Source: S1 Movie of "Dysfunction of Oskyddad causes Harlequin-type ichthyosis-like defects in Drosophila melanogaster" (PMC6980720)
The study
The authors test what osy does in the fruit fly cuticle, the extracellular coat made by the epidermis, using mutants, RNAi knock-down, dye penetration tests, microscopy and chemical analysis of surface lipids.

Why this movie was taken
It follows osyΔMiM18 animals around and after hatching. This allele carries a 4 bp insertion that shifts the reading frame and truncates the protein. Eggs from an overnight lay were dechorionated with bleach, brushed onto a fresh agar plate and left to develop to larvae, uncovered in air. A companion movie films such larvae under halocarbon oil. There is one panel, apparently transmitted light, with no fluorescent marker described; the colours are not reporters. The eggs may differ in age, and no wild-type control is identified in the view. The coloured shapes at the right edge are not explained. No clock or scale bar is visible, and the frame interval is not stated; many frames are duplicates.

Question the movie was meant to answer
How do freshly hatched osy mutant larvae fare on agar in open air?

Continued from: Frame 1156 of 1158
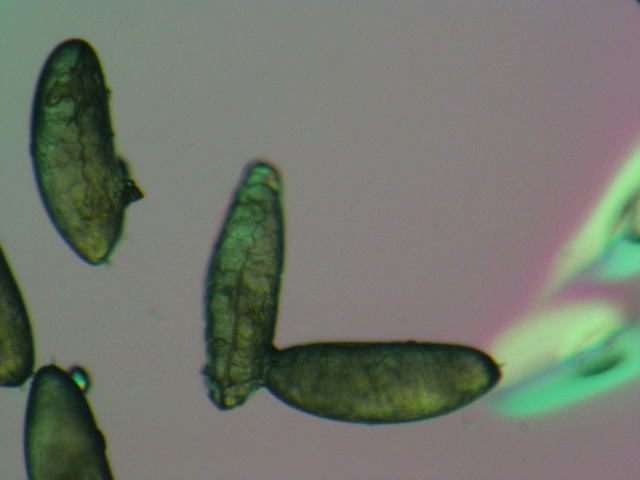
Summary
At hatching, a fly larva gives up its waxy vitelline membrane and relies on its cuticle to hold water. That fluid is also its skeleton: muscles squeeze it to push the front forward. The central larva pumped this way about twenty times by frame 293, changing its length by 10–15 per cent per stroke and folding its segments transiently. Its rear stayed fixed until about 240, then was drawn forward repeatedly (243–349), yet it never crawled away. From about 350 it quietened, with a fold deepening behind the head but no loss of trunk width. It made one sudden contraction and push at 604–610, then settled. Between 757 and 831 its trunk narrowed by 4–9 per cent, its silhouette fell by about 6 per cent and its tail collapsed. After about 845 no movement can be told from background.

Its final length and angular tail resemble frame 1, after which it rounded out again, although the final silhouette is about 6 per cent smaller. Shape alone therefore does not prove water loss; gradual narrowing without matching elongation, and failure to recover over more than 300 frames, are the better evidence. The enclosed neighbours' outlines did not shrink, and both were still moving late.

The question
The movie answers this partly. The one larva that can be followed fares badly: vigorous to about 350, one last push at 604–610, deflated by 831, and still from about 845 to the end. In the companion movie, a larva of the same genotype under oil bends and stretches vigorously to the last frame, stated there as 100 minutes, with shed membrane trailing from its tail. It too goes nowhere much, so failure to advance is not what air adds; collapse and stillness are. That supports drying, as does a later paper stating that osy mutations cause rapid water loss and death [PMC7423992]. Exhaustion, injury or other causes of death remain possible in this animal, and complete hatching is not established. With one larva per condition, no wild type in air and no stated time scale here, the movie cannot give a survival rate or by itself assign the failure to osy. If this recording, which has as many frames as the companion, also lasted about 100 minutes, collapse came at roughly 65–70 minutes; that is a guess.

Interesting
1. The central larva pumps vigorously without advancing (1–610). Its tail can be pulled in after 240 and leaves no visible shell, so it is probably stuck to agar, its neighbour or a thin membrane rather than fully sheathed. The film beyond its head stays put and fades after about frame 51, so it could be membrane or a drying trace. I am confident of the failure to advance, not of the cause. Label the vitelline membrane and compare isolated wild-type and mutant siblings.

2. Pumping fades by about 390, some 370 frames before the clear narrowing. Silhouette and width hold throughout that quiet, so reduced muscle drive may precede collapse rather than follow from it, although loss of thickness would be invisible from above. I am confident of the order, not of the cause. Image muscle calcium while tracking body volume from the side, and test whether humid air or rehydration restores movement.

3. The upper animal's tracheal network appears within a few frames, at about 1135–1141, probably by gas filling, so this embryo was younger than the exposed larva and its outline and movement are an imperfect control for it. The still larva's tracheae stay dark to 1156, suggesting that the tubes do not flood as the body fails. I am fairly sure these are tracheae. Film embryos staged by tracheal filling, with a marker for the tracheal lumen.

